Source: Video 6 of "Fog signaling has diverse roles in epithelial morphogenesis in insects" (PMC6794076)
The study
The authors film living embryos of the beetle Tribolium castaneum and knock down components of the Fog signalling pathway by RNAi, to test what this pathway does in early development.

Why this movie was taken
It is part of the basic description of normal development. The embryo is wildtype, with no knockdown, and transiently expresses GAP43-YFP, a membrane marker (shown in green) that outlines the cells. The field covers part of the epithelium made up of presumptive serosa (a future extraembryonic tissue) and germ rudiment (future embryo and amnion); the frames do not label which cells are which. The large panel is a maximum intensity projection, anterior left, ventral down. The narrow panels are sections through the midpoints of the frame: transverse and sagittal (from the orientation, probably right and bottom respectively). The printed clock runs from 0 to 130 min, probably about 2 min per distinct frame. Scale bar 20 µm.

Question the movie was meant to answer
What happens to the shape, size and arrangement of the cells in this epithelium during germband formation, seen from the surface and in section?

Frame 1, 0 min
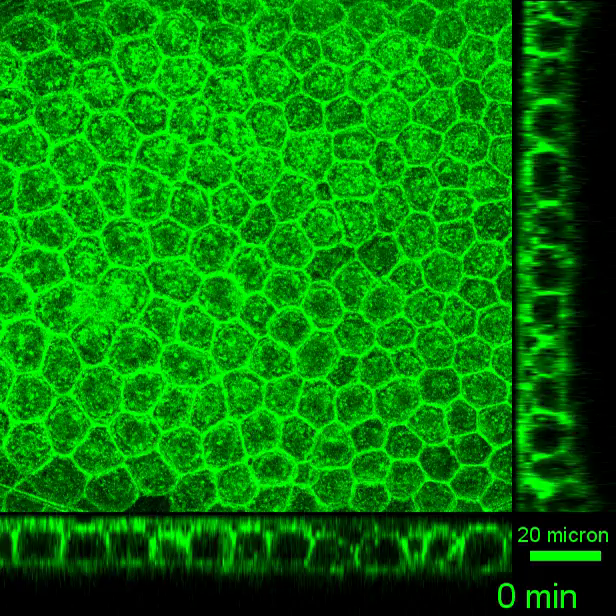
The blastoderm of this *Tribolium* embryo is a single-layered epithelium that has to become two very different tissues. In this beetle, anterior-dorsal cells are known to form the serosa, a thin sheet that eventually envelops the embryo, while the remaining cells form the germ rudiment, which condenses ventrally and posteriorly to give embryo and amnion. Cells can achieve this by changing height and apical area, by exchanging neighbours, or by dividing. Fog signalling, which in *Drosophila* drives apical actomyosin contraction through a G-protein-coupled pathway, is the study's candidate regulator; this unperturbed embryo supplies the normal baseline.

At 0 min the epithelium is still fairly uniform. GAP43-YFP outlines closely packed polygonal cells, mostly 10–15 µm across, and the sections show one layer about as tall as the cells are wide, so they are roughly cuboidal. Membrane signal beneath many dark cell interiors suggests that these cells are largely closed off from the yolk. Posterior cells look slightly smaller than anterior ones, perhaps an early hint of regional difference, but no sharp boundary separates the two fates. Speckled signal within the outlines is probably marker on the apical surface and in vesicles, merged by the projection. Cell movement cannot be judged from one frame.

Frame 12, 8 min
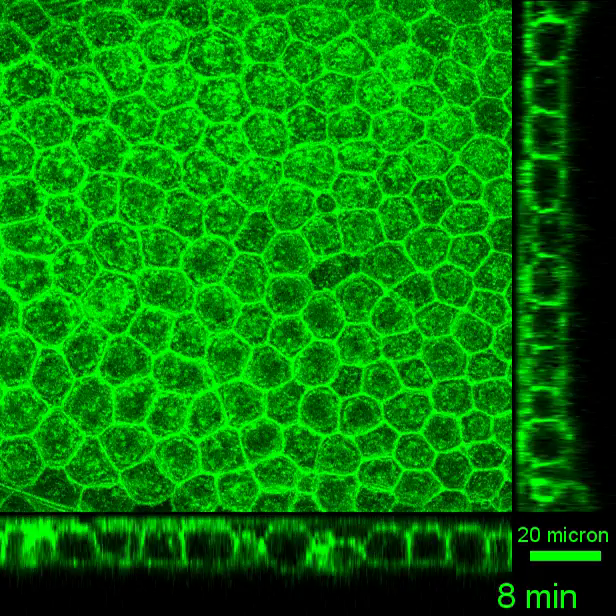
The epithelium has begun to move as a coherent sheet while still keeping its cuboidal form. Most recognisable cells have crept ventrally by about 3 µm in 8 min, and some dorsal-posterior cells have gone farther, while a fine line near the anterior-ventral edge stays in place. That line probably lies on the egg covering, so the cells seem to be sliding beneath it rather than the whole egg drifting. Anterior cells also shift slightly forward and posterior cells backward, which suggests mild stretching along this axis, although flow over a curved surface could contribute.

Neighbours that can be followed mostly remain together, and I see no clear division. Cell height is essentially unchanged; the sections differ mainly because new cells have entered their fixed planes. So the movement precedes obvious flattening or columnar growth here. It may be driven by forces outside the field, such as germ rudiment condensation. One cell with a tiny apex has persisted and become rounder, so it has not ingressed.

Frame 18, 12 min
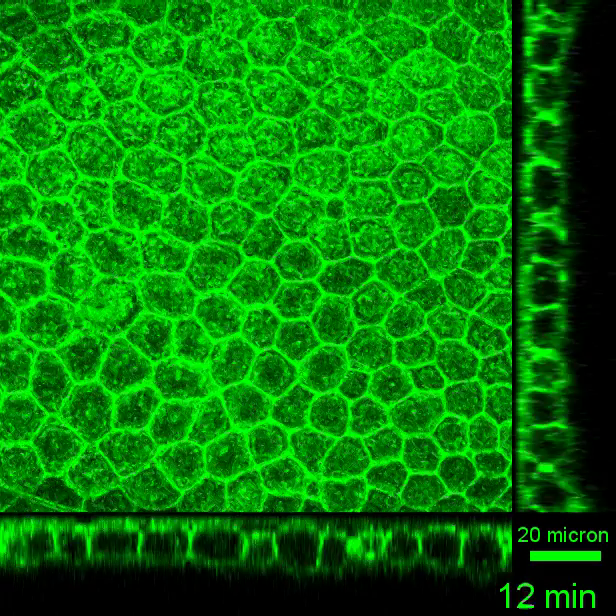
The sheet is now stretching unevenly along the head-to-tail axis while remaining a single, still roughly cuboidal layer. Some dorsal-posterior cells move about 4–6 µm toward the posterior in 4 min, the most anterior cells hold position or edge forward, and ventral cells move less. This strengthens the earlier hint of stretching. Dorsal cells are probably starting to spread, or being pulled by tissue beyond the field. The layer is now about a tenth lower than at 0 min, so flattening has begun, though only slightly.

Individual apices also change locally. One small posterior-ventral cell visibly narrows at its surface while an adjacent cell widens; this could be contraction of its own actomyosin or squeezing by neighbours. The central cell whose apex was dark, and apparently recessed, now carries surface GAP43-YFP much like its neighbours, so it probably rose back level rather than ingressing. The tiny-apex cell also persists. I see no clear division or neighbour exchange, so movement and modest shape change seem to account for this interval.

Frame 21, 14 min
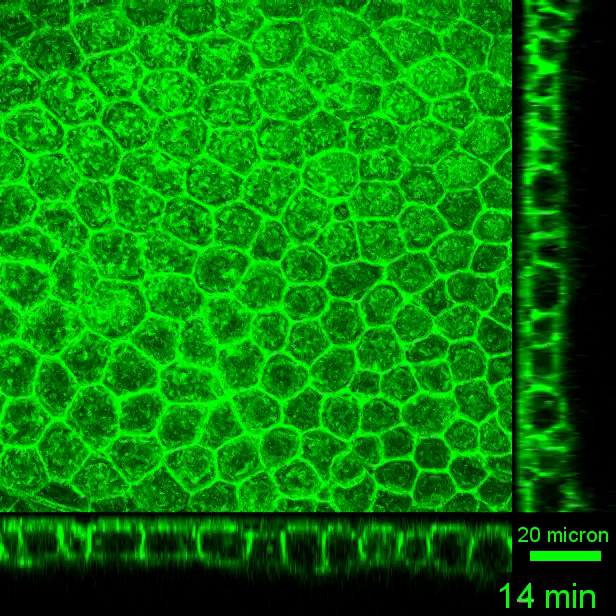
At least one cell in the posterior-ventral part of the sheet now appears to be dividing. A large, single-outlined cell at 12 min has become dumbbell-shaped by 14 min, with rounded lobes and its membrane indented on both sides. This is probably early cytokinesis, when an actomyosin ring pinches the cell in two, though two separate daughters are not yet visible. Other work shows that *Tribolium* germ rudiment cells keep dividing while serosal cells stop, so this cell may belong to the rudiment.

Around it, posterior cells keep sliding about 2–3 µm toward the tail, while anterior cells nearly hold position, so lengthwise stretching continues. Neighbours still travel together. Near the posterior edge, one small apex has re-expanded while the cell just dorsal to it has narrowed, suggesting fluctuating contraction or mutual squeezing rather than commitment to ingress. The tiny-apex cell still persists, and the sections show no clear change in cell height.

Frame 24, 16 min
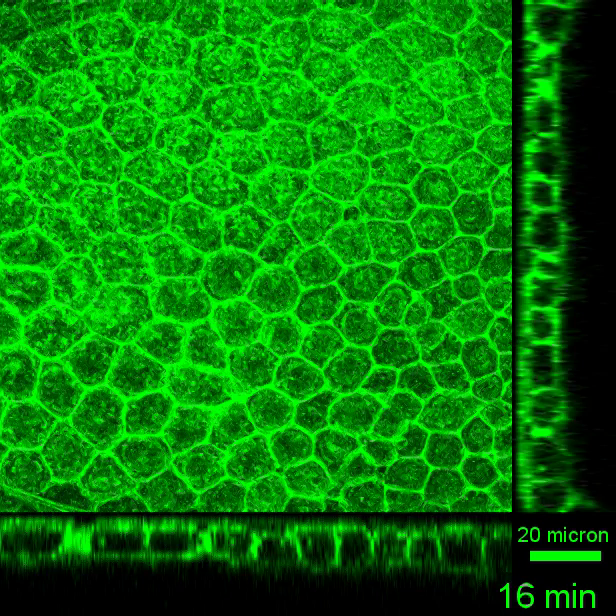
Division is now probably under way in more than one posterior cell while the sheet keeps stretching. The dumbbell-shaped cell has given way to two small, angular profiles separated by GAP43-YFP membrane, consistent with completed or nearly completed cytokinesis. Its crumpled surroundings leave the daughters' exact borders uncertain. Farther dorsal, a cell that was round at 14 min is replaced by two abutting rounded profiles of unequal apparent size, probably another division. Mitotic rounding and pinching can locally deform neighbouring junctions, so irregular outlines here need not mean ingression or neighbour exchange.

Posterior cells move about 3–5 µm tailward in 2 min, while the most anterior cells shift less than about 2 µm. Most identifiable neighbours stay together, so the sheet appears to accommodate this mainly by changing cell shape. The cell with the tiny apex travels along and still persists. The layer is also getting lower: anteriorly it has lost more than a tenth of its starting height, and in the dorsal part of the transverse section nearer a fifth. Stretching is therefore already paid for by thinning.

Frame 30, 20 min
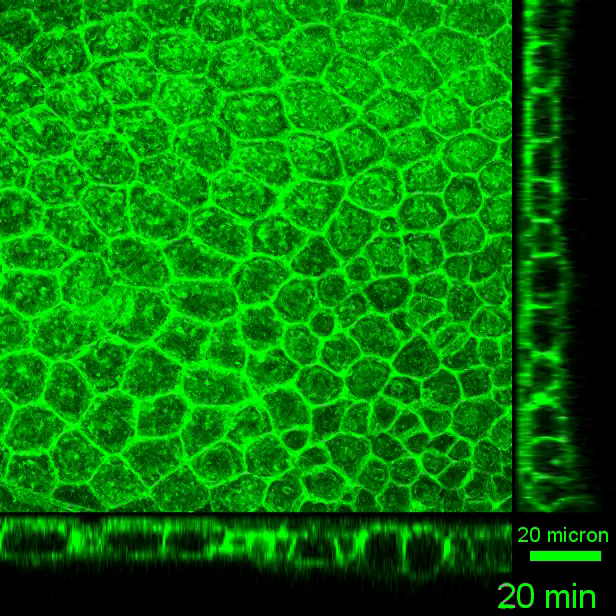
A burst of cell division is now splitting the posterior-ventral epithelium into much smaller cells, while anterior and dorsal cells stay large with no clear cleavage. Several posterior cells about 10 µm wide are replaced by pairs of smaller profiles. In one case, a rounded cell near the middle gives way by 18 min to a small round profile beside a larger one, probably daughters still re-expanding their apices. The spread suggests a loosely synchronous mitotic round. The emerging size boundary fits the known absence of division in *Tribolium* serosa [PMC7645651], though no fate marker confirms it. So small apices here need not mean Fog-type apical constriction.

The flow also speeds up: the tiny-apex cell persists and moves about 4 µm tailward, then 6–7 µm in successive 2-min steps. Anterior cells follow more slowly, by roughly 3–5 µm overall, so stretching continues. In section the two populations part ways: anterior cells are now about a sixth lower than at 0 min, whereas posterior cells keep their height. Some posterior cells look rounder and bulge basally, perhaps from mitotic rounding, although tissue is passing through a fixed plane.

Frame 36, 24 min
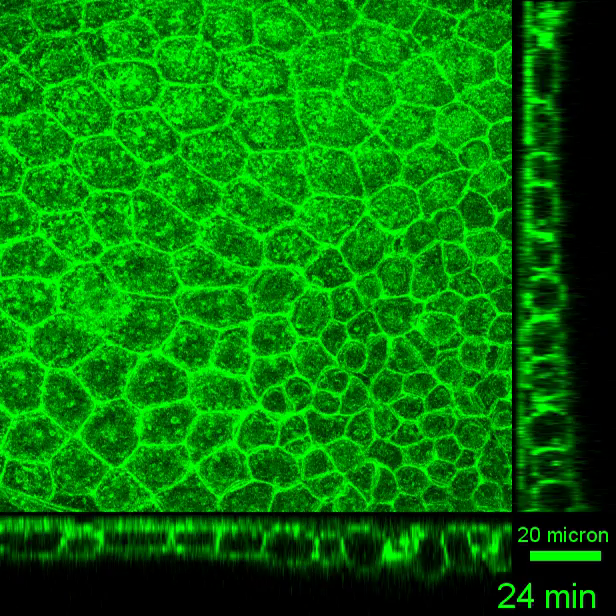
The mitotic round is reaching the anterior and dorsal margins of the small-cell region, sharpening its contrast with the large cells that have not divided. Near its anterior edge, cells still single at 22 min are replaced by pairs of abutting small profiles at 24 min. Farther dorsal, the neighbour of the tiny-apex cell has become two rounded profiles with a notch between them, probably a recent cleavage. Earlier divisions lay more posterior-ventrally, so mitosis may be spreading toward the presumptive serosa border, although cells also flow into view.

The flow has slowed: posterior cells move about 5–6 µm over 4 min, now ventrally as well as tailward, and anterior cells roughly 2–3 µm. The tiny-apex cell appears reduced to a dark slit, either squeezed by its dividing neighbour or beginning to leave the surface. In section the layer stays single, and a step has formed: the undividing anterior cells are about a fifth lower than at 0 min, while posterior cells remain taller and rounder. Because the same anterior cells are still largely in view, this is genuine flattening.

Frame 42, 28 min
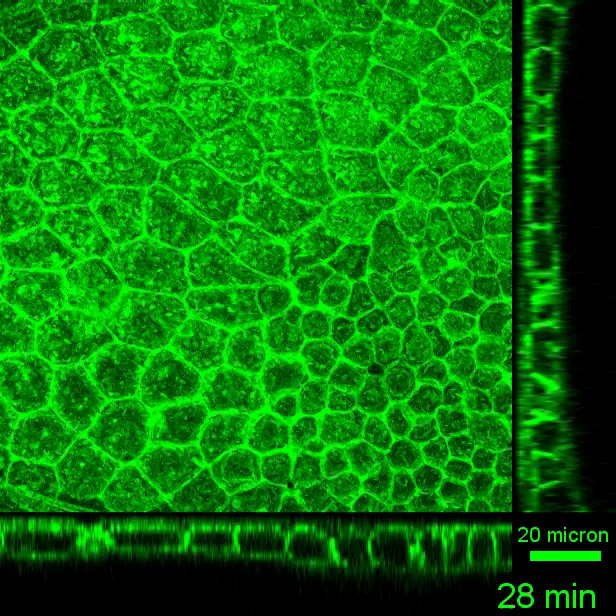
The posterior-ventral epithelium is coming out of its mitotic burst and repacking as a compact layer of small cells. At 24 min many daughters were crumpled or double-outlined; by 28 min most have smoother polygonal or rounded apices with clearer GAP43-YFP borders, probably as junctional tension and adhesion recover. A few late divisions appear at the border: one large cell is replaced by two abutting small profiles by 26 min, and a rounded cell farther dorsal probably splits by 28 min. Large anterior and dorsal cells still show no clear cleavage, so the size boundary is now abrupt.

In sagittal section, posterior lateral membranes are closely spaced and the layer remains taller than anteriorly, so these cells look more columnar, largely because division has narrowed them. Anterior cells still drift roughly 3–4 µm tailward, without obvious further thinning. Small dark spots between daughters may be transient gaps or shrunken apices; neither establishes ingression. I can no longer follow the tiny-apex cell with confidence.

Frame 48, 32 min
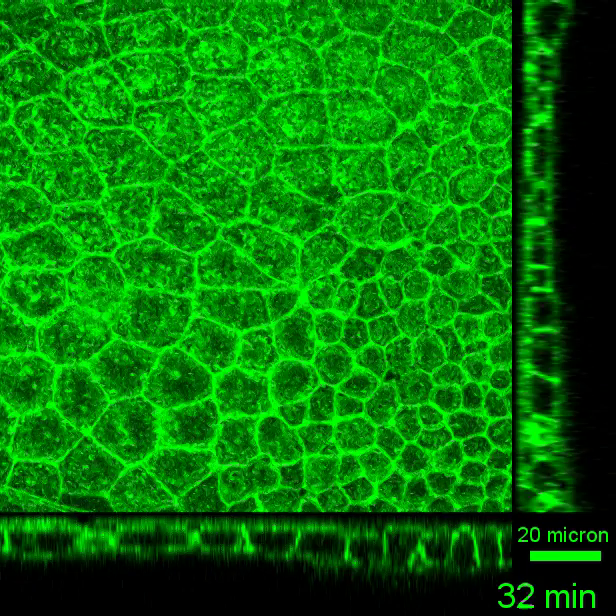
Most of the posterior-ventral epithelium is settling after its mitotic round, its cells fitting back together as the flow carries them on, but border cells still divide. Toward the dorsal border, an hourglass-shaped cell at 28 min has become two profiles by 30 min, and a large ventral border cell becomes lobed by 32 min, perhaps starting to cleave. Elsewhere, a small round cell double-outlined at 28 min has a broader, angular apex by 32 min, sharing GAP43-YFP borders with its neighbours as expected when a cell re-expands after division. The dark spot beside it persists at 30 min but is smaller by 32 min, and another near the ventral edge also shrinks. This favours temporary gaps closing as junctions are restored, although apices finishing their disappearance would look similar.

Small cells move about 4–5 µm tailward and slightly ventrally, border cells 2–3 µm, and the most anterior cells only 1–2 µm, so large cells still experience lengthwise stretching. The step from lower anterior to taller posterior epithelium shifts tailward in section, mainly because tissue crosses the fixed plane. The anterior layer holds its reduced height, and some posterior lateral membranes lean together, suggesting uneven packing; coordinated apical constriction is not evident.

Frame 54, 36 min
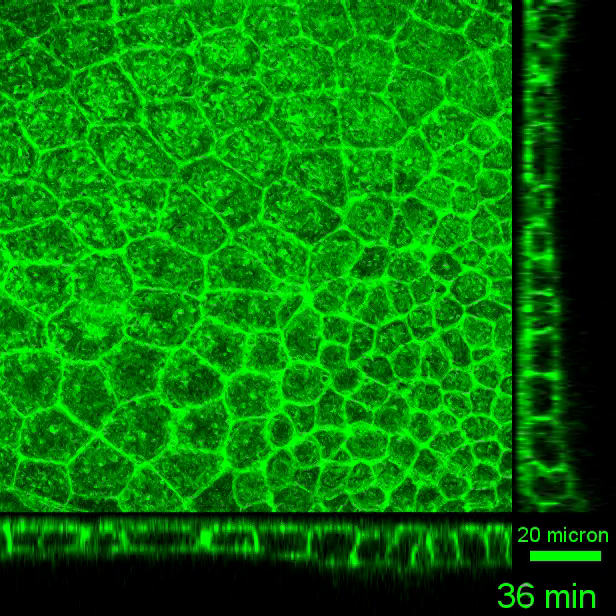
The epithelium now moves more as a unit, so lengthwise stretching has eased, but border cells keep dividing. A bean-shaped cell near the ventral side of the border, single at 32 min, is replaced by two round profiles at 34 min, and a lobed cell just ventral to it also separates into two. A rounded cell in the middle of the border splits by 36 min, and another farther dorsal pinches at 34 min and is two cells by 36 min. The compact round or oval apices along the edge are therefore mostly new daughters, not constricting cells.

Most large anterior and dorsal cells drift about 2–3 µm tailward, similar to the border cells; small posterior-ventral cells go slightly farther, partly ventrally. The earlier speed difference was therefore probably intermittent rather than a steady pull.

At the boundary, several membranes still meet at one GAP43-YFP-rich point, and the wedge-shaped cell beside it, a daughter of a border cell that divided by 26 min, has narrowed. This rosette-like junction could precede neighbour exchange, though none is resolved. The dark spot among the daughters has nearly closed, supporting junctional repair. The layer remains taller posteriorly; anterior cells are about a quarter lower than at 0 min.

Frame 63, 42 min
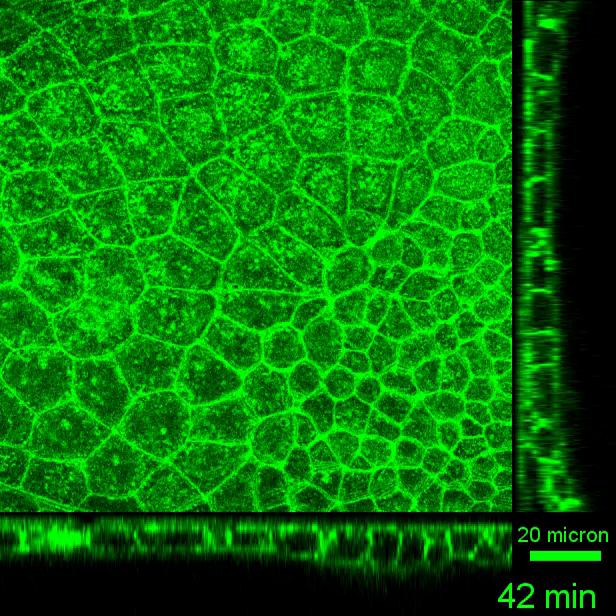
Cells along the edge of the small-cell region are still dividing, one by one rather than in step. A border cell about 12 µm wide stays single through 40 min. By 42 min two rounded, GAP43-YFP-outlined profiles replace it, probably new daughters. An oval cell farther ventral may split by 38 min, and another farther dorsal splits by 40 min. Several neighbours at the edge have rounder outlines, perhaps entering mitosis or relaxing under altered tension. Large anterior cells show no cleavage.

Border cells travel about 6 µm tailward, mostly after 38 min, while dorsal-posterior cells move only about 2–3 µm, so the flow is again uneven. The rosette-like junction persists without a resolved neighbour exchange. A small oval daughter from the divisions at 34 min is squeezed against its large anterior neighbour but keeps its apex, which argues against ingression. Fine striations across ventral apices may be folds of slack surface membrane. The section still shows a single layer, taller posteriorly; the anterior layer is nearly 30% lower than at 0 min and its cells are clearly wider than tall.

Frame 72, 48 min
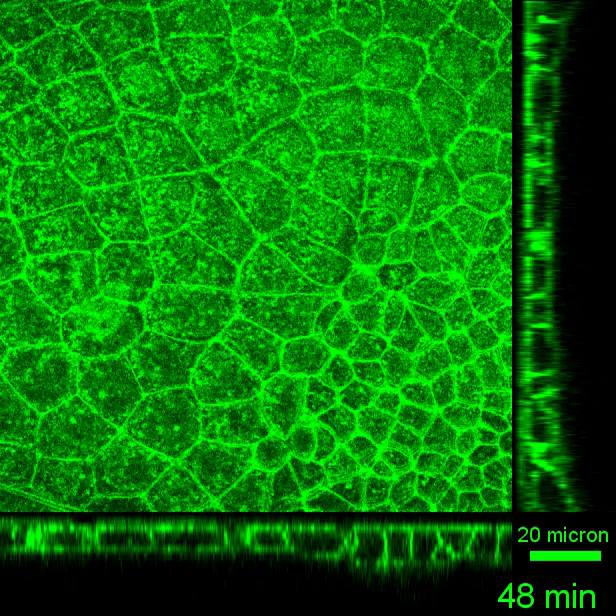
The sheet is stretching again, and cells along the edge of the small-cell region divide in quick succession. A large cell beside the rosette-like junction, single at 42 min, is two profiles by 44 min, and the cell just dorsal to that junction is replaced by two smaller ones by 46 min. One rounded border cell on the ventral side, about 13 µm wide, stays single through 46 min; by 48 min two abutting round profiles replace it, separated by GAP43-YFP membrane. Deeper in the small-cell field, many rounded apices have become angular, as expected when post-mitotic cells regain tension against their neighbours.

Dorsal and central large cells now move about 5–6 µm tailward, anterior-ventral ones only about 2 µm. Among the anterior cells the dorsal side has thus gone from lagging to leading. Some large cells take up the strain: one central cell lengthens from about 22 to 25 µm without dividing. Posterior border cells swing ventrally while anterior cells edge dorsally, which shears the sheet. The narrow wedge-shaped daughter beside the membrane-rich vertex is squeezed further, but its neighbours show no concerted constriction. In section, the step to taller posterior cells shifts about 8 µm tailward, largely with the flow, and the anterior layer stays about 30% lower than at the start.

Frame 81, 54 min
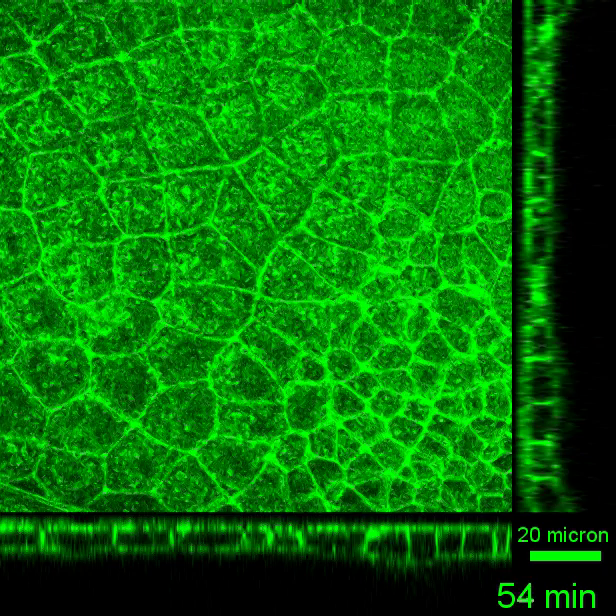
Border cells are still dividing while the sheet stretches lengthwise and shears. One hexagonal cell at the anterior edge of the small-cell field is replaced by two abutting round profiles by 50 min, probably daughters. The pair noted at 48 min becomes more angular by 54 min, consistent with post-mitotic cells regaining junctional contact and tension. A larger border cell between these pairs shortens from about 18 to 13 µm and rounds up without splitting; it may be entering mitosis, so this is weak evidence for apical constriction.

Dorsal cells move about 5–8 µm tailward, the small posterior-ventral cells about 7–8 µm and anterior-ventral cells only 2–4 µm. The small cells therefore lead, moving ventrally by 2–5 µm as anterior-dorsal cells edge dorsally. The stretched central cell stays about 25 µm long, so it is not simply rebounding. Near the rosette-like junction, GAP43-YFP-rich membrane is now spread over several vertices; neighbours may be rearranging, but blurred outlines prevent confirmation. The height step again shifts tailward, by about 5 µm, and the anterior layer is now about a third lower than at 0 min.

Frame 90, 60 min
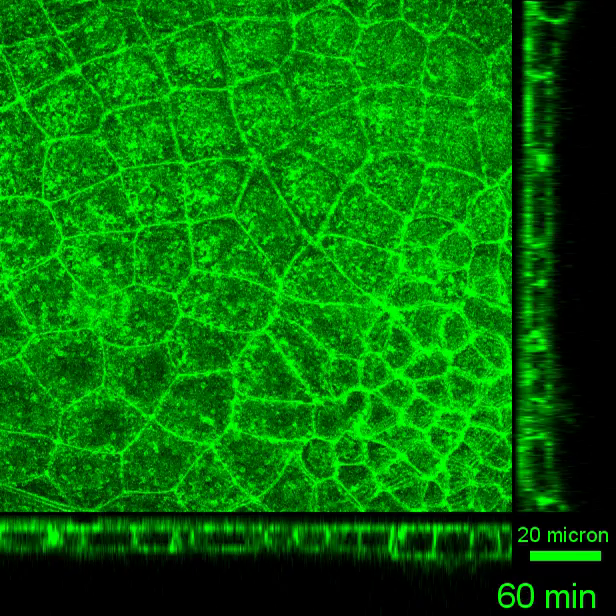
The large cells along the border are being pulled out toward the small-cell field while one border cell goes through what is probably mitosis. The cell that was rounding at 54 min is nearly circular by 56 min, then loses its smooth outline. By 60 min it is angular, with a small dark rounded lobe at its posterior-dorsal corner. This fits early cleavage better than apical constriction, although two full daughters are not resolved. Its large anterior neighbour changes from rounded to wedge-shaped, with long straight edges that suggest tension.

Farther dorsal, the scattered GAP43-YFP-rich vertices gather into one bright junction along a fairly continuous line at the border. An actomyosin cable under tension is known at this tissue boundary in *Tribolium*, strongest later, at serosa closure [PMC7645651], but a membrane marker cannot show one.

Small posterior cells and dorsal-posterior cells move about 9–10 µm tailward, anterior-dorsal cells 6–9 µm and anterior-ventral cells 4–5 µm, so the sheet is mainly lengthening. Many large cells are now 18–23 µm wide but only about 8 µm tall: gradual spreading and thinning have turned a cuboidal layer into a flat one.

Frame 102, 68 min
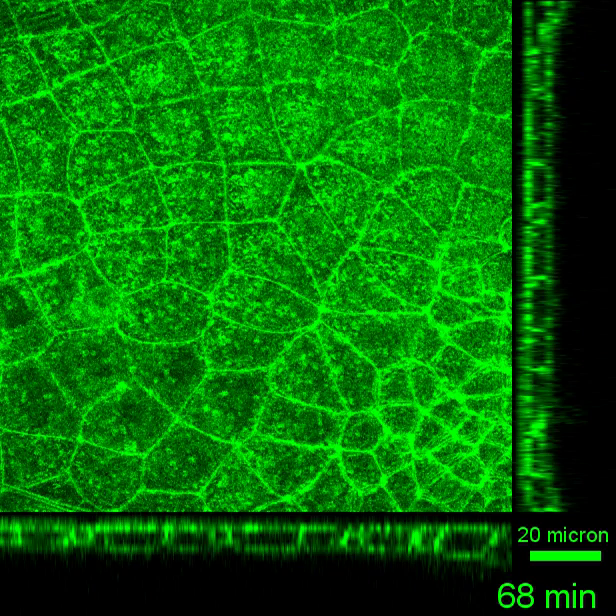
Neighbour exchange may now be beginning among the large cells as shear carries them tailward. Next to the small-cell field, a string of short GAP43-YFP-outlined junctions shrinks from roughly 10–14 µm to about 5 µm, drawing several large cells toward one vertex, like a rosette. The long straight edges radiating from it suggest tension, but no new contact has opened, so exchange is incomplete. The bright junction noted at 60 min disperses by 66–68 min, arguing against reading it as part of a stable border cable.

The suspected border division is confirmed: two round profiles, 7–8 µm wide, appear by 62 min. One re-expands to about 10 µm by 64 min while the other becomes angular, consistent with recovery after cytokinesis rather than ingression.

Dorsal and central cells travel about 10–12 µm tailward and anterior-ventral cells about 7 µm, so large cells occupy more of the field as small cells leave it. The large-cell layer shows no clear further thinning.

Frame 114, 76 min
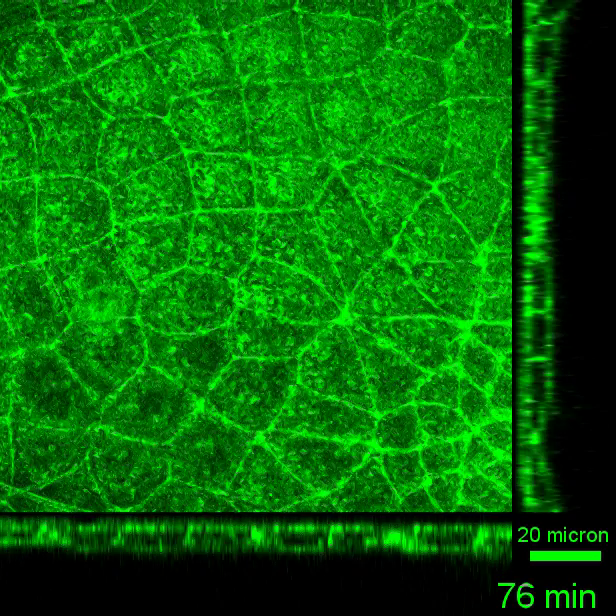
The large cells next to the small-cell field are being stretched toward the tail again, and the rosette among them tightens without resolving. Between 68 and 76 min its last short junctions merge into one bright GAP43-YFP vertex, where several long, fairly straight borders converge. No new contact opens, so neighbour exchange has stalled or is slow; radial tension could hold this shape, but the membrane marker cannot show myosin.

Border cells travel about 11 µm tailward, while the rosette and anterior-ventral cells move about 7 µm. Consistent with that difference, two borders linking these regions lengthen from about 29–30 to 33–34 µm, so cell elongation still absorbs much of the strain.

No new division is clear, suggesting that the late divisions along this border are tapering off. Recent small daughters persist, and several are now more angular. The taller posterior cells have largely left the sagittal plane, leaving a low layer about 8 µm high; this is replacement by flow, not clear thinning.

